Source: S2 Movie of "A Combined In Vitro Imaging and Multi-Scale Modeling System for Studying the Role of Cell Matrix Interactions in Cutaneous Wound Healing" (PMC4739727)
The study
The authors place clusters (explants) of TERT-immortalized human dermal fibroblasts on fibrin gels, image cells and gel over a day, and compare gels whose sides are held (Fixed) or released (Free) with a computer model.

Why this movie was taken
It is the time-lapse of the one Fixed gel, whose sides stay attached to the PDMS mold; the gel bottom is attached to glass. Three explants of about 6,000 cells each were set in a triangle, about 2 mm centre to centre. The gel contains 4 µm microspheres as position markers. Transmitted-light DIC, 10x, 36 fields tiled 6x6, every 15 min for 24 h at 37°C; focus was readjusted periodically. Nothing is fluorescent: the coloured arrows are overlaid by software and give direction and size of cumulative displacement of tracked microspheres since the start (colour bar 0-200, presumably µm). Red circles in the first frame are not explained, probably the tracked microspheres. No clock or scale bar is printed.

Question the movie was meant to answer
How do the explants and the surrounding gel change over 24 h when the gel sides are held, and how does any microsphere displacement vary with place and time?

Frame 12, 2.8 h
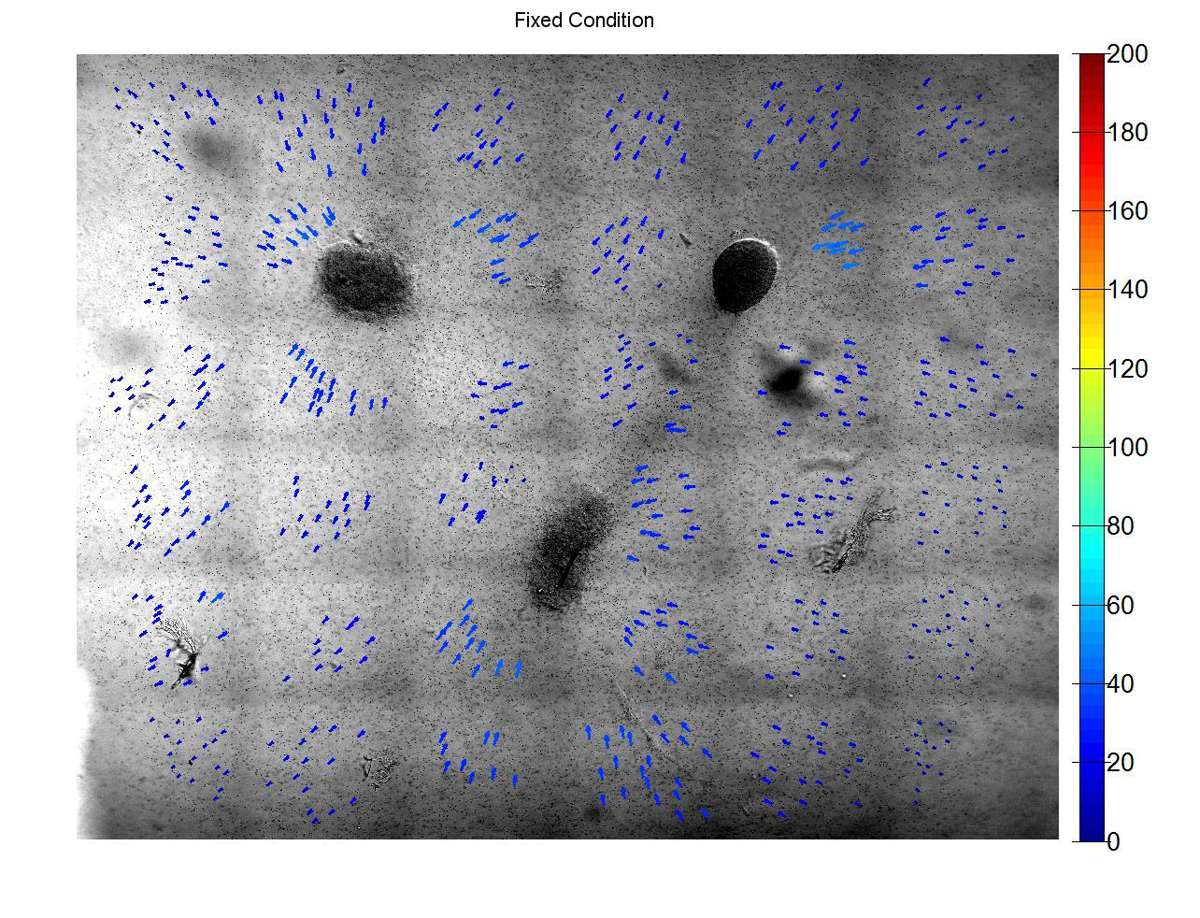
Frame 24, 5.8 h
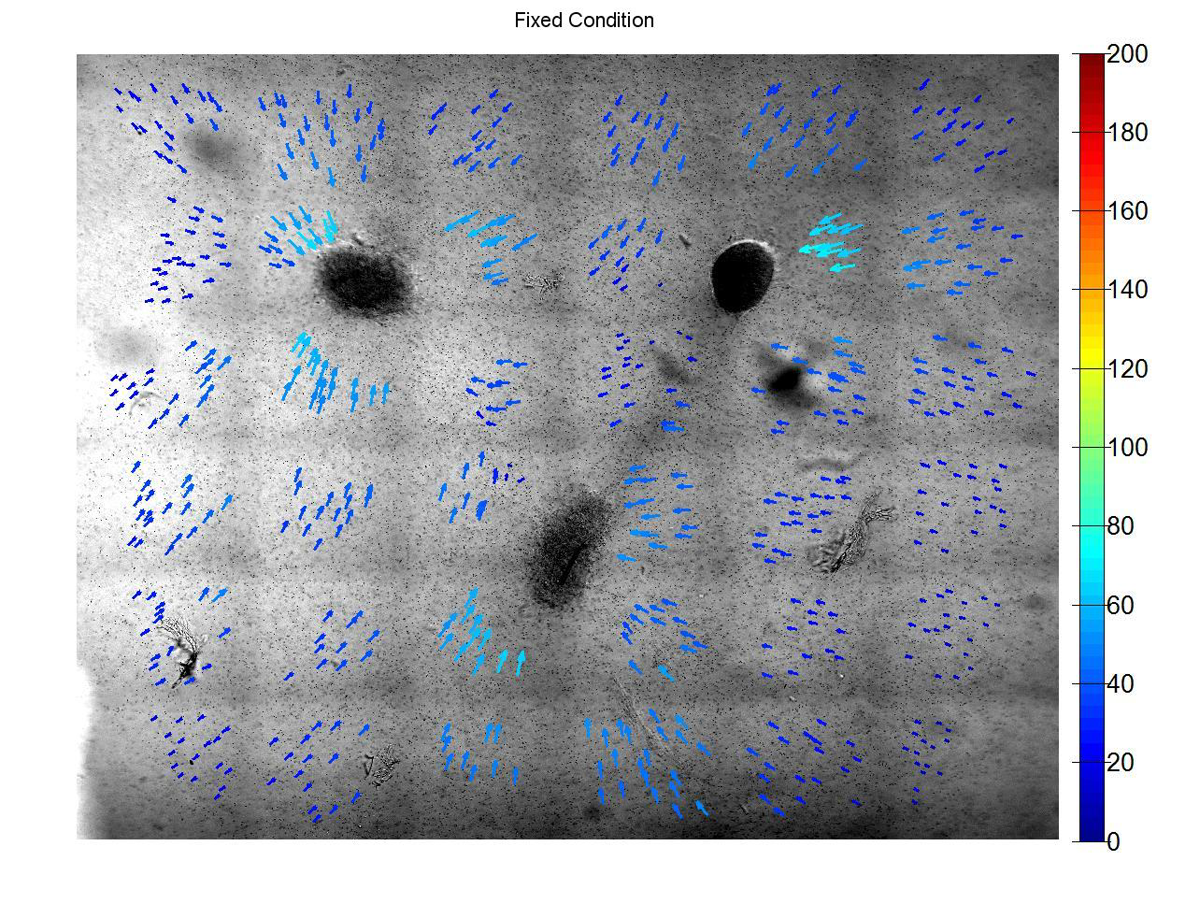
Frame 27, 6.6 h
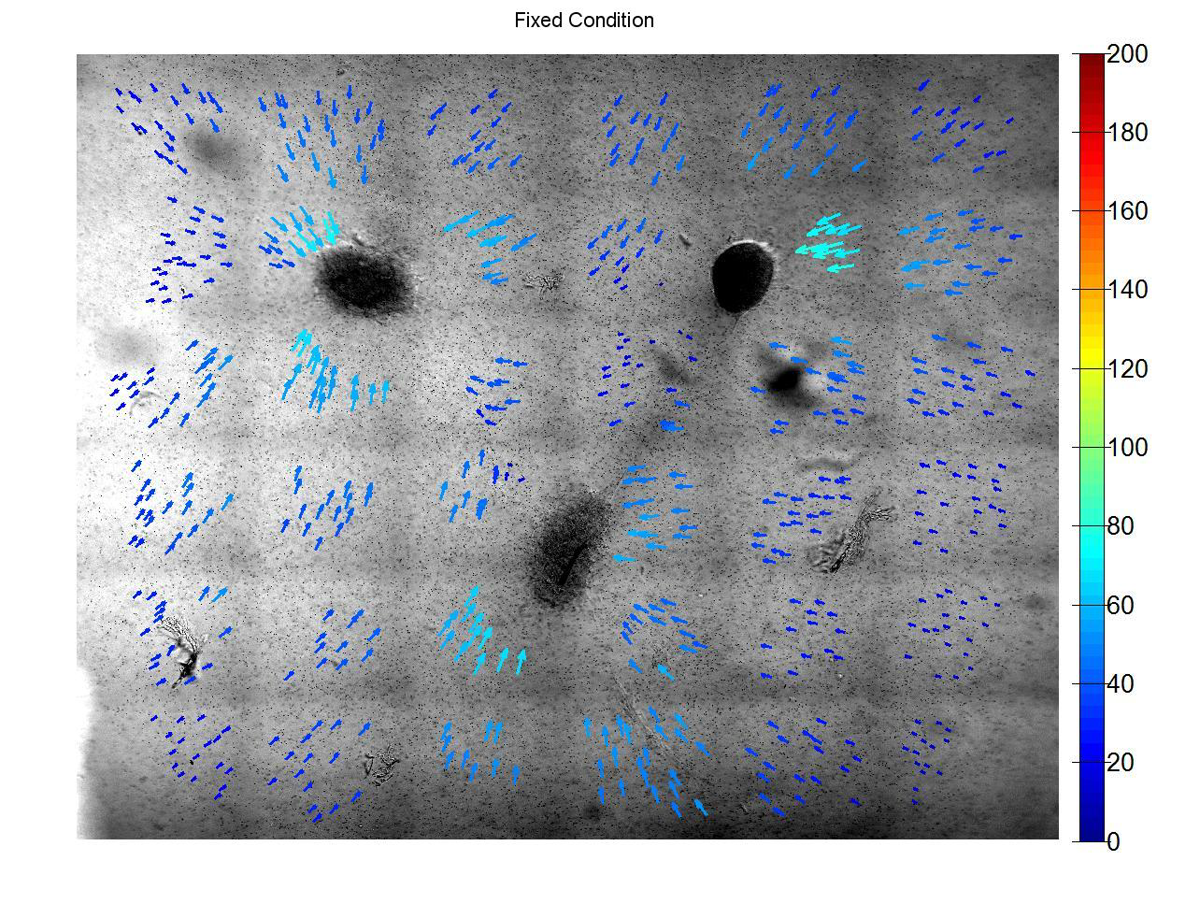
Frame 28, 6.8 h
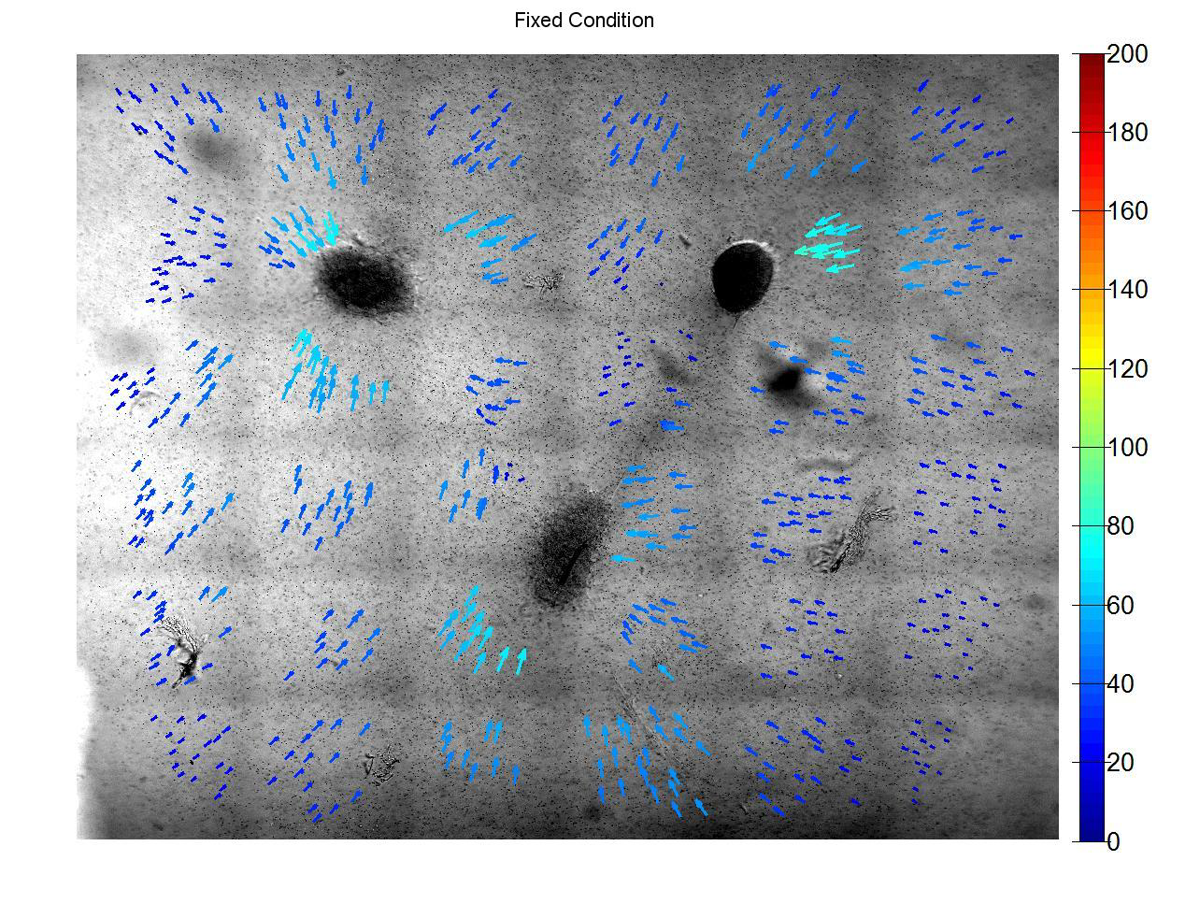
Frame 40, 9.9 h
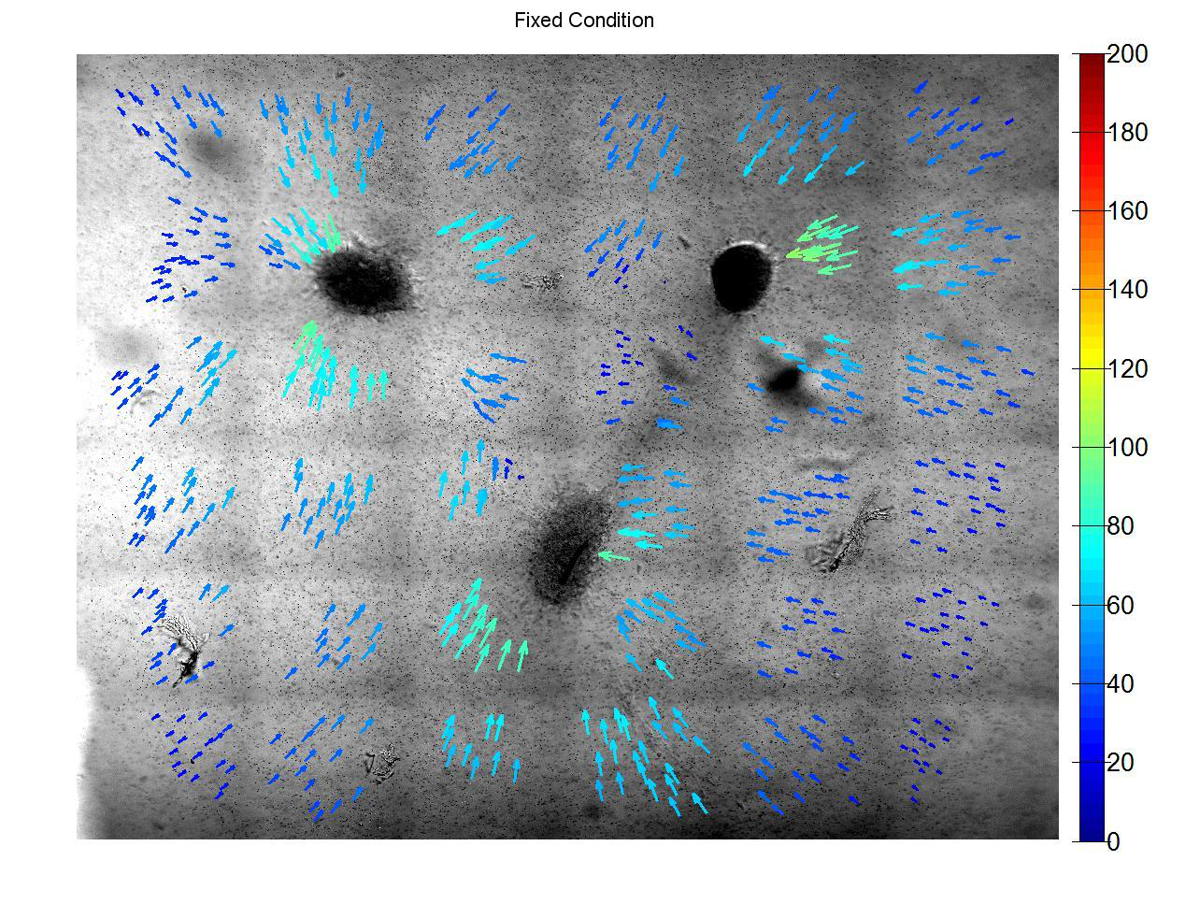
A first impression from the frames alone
The broad cluster wins a tug-of-war: inter-cluster matrix moves toward it and away from the other two. Seen: beads approach the broad cluster on several sides, including from inside the triangle. Gel between compact and broad clusters moves away from the compact one even close to it, and most gel between broad and elongated clusters moves about 75-100, largely toward the broad one. Nominal cell number is the same (about 6,000 each), so equal sources would predict a stationary zone near each midpoint. Inference: mechanical output may depend on shape or footprint. A flatter cluster with more cells touching fibrin could pull harder than a compact one whose cells mostly grip each other. Unequal real cell number, viability, or distance to the held sides could also explain it.

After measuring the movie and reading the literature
One of three cell clusters out-pulls its neighbours
In the one held-side gel filmed, matrix between three nominally equal fibroblast clusters slid toward one of them, which drew in about 1.6 times as much as each neighbour; why is untested, and its broad footprint does not account for it.

What could not be tested comes first: there is one Fixed movie, with no cell counts, no viability data and no position swap. The cause of any inequality between clusters is therefore untested.

Fibroblast clusters on fibrin contract and draw gel toward themselves. If three clusters pulled equally, gel between any two would be nearly still near the midpoint. In this gel it is not. I remeasured motion from the bead texture with the drawn arrows masked out, and the result agrees with the authors' table (r = 0.89). At 24 h, 9 of 9 points sampled between broad and compact clusters, and 9 of 9 between broad and elongated, had moved toward the broad one, by 74 and 95 um at the midpoints. Between compact and elongated the midpoint moved 35 um toward the elongated cluster. The bias is present by 2.8 h and survives subtraction of the mean shift. The observation stands.

Inference about pull: mean inward motion on a ring, which a uniform shift cannot change, is 95 um around the broad cluster, 56 around the compact and 61 around the elongated. A fit gives relative strengths 1.54, 0.61 and 0.85. In an elastic sheet with fixed walls the broad cluster is strongest in 27 of 27 settings, and equal sources never shift the two midpoints by more than 17 and 33 um toward it.

Results against this: on the sides facing away from the triangle the broad cluster draws less (83 um) than the others (107 and 109), so its excess lies on the inner side. The Free gel also moves toward its top-left cluster, and both gels share an up-left mean shift. A positional or set-up contribution is likely.

Footprint is a poor explanation in 2 of 2 gels. The elongated cluster is as large as the broad one but pulls about half as strongly. In the Free gel the top-left cluster is the smallest and is not the weakest. Summed optical density, a crude proxy, is similar in the three Fixed clusters.

The authors plot these arrows in Fig 4, average them by region in Fig 5 and tabulate magnitudes in Table S1. They name unequal cell number and force as reasons for unequal fiber alignment. I found no statement that one explant dominates. Deformation set by source size and contractility is known for isolated spheroids (PMC7192581). This is a real, unreplicated and probably ordinary result of unequal sources plus set-up asymmetry.

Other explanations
1. Footprint sets pull (first reader): about 8%. For: L is larger than R (6482 vs 4486 px) at similar summed optical density (5976 vs 6537; crude DIC proxy). Against: B is at least as large (6856 px) but pulls about half as much; in the Free gel the smallest cluster is top-left (8040 vs 9928 and 10179 px, the latter two partly inflated by shadows) and is not weakest. Footprint fails to order the clusters in 2 of 2 gels.
2. Position in mold, or a set-up bias shared by both gels: about 25% as main cause; probably a contributor. For: both gels have an up-left mean shift (20 up/19 left um Fixed, 25 up/8 left Free), both move toward top-left, and L's excess is on the inner side only. Against: 0 of 27 equal-source fixed-wall simulations reach the measured midpoints; ring inflow is shift-independent and strongly unequal only in the Fixed gel.
3. Stage drift: under 4%. Edge static through frame 64, effect present by 2.8 h, survives mean subtraction.
4. Tracking artefact, including the one-tile jump near 17 h beside L: under 3%. PIV is independent and the effect precedes the jump.
Unequal cell number and unequal activity per cell are both inside the best reading and cannot be separated.

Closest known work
Nearest opened: PMC4739727 (source). Same gel and same plotted field; offers unequal force per explant as a possible reason for unequal fiber alignment. Left as new: only the measured missing stationary zones and per-cluster strengths in this one gel.
PMC7192581 (opened, passages): isolated tumor spheroids in collagen; deformation scales with spheroid size and contractile pressure (contractility = pressure x surface area). Same principle that source strength sets matrix displacement; differs in cell type, embedding, and no competing neighbours.
PMC10400639, PMC4791242, PMC11078555: search openings only, not opened; force transmission between cells, or spheroid contraction of collagen; nothing on competing unequal clusters in what I read.

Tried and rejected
Stage drift. Tracker error: PIV against Table S1. Equal sources with fixed walls: 27 settings. Footprint: area and optical density. The free-boundary elastic version without glass coupling was singular and discarded; the Free-gel fits in a check use fixed walls, the wrong boundary for that gel, and are only indicative. The simulation overpredicts ring inflow (79-118 um Fixed), so its absolute size is not trusted. First calibration of 5.2 um/px was wrong and replaced by 6.4. Arrow segmentation by colour was dropped.

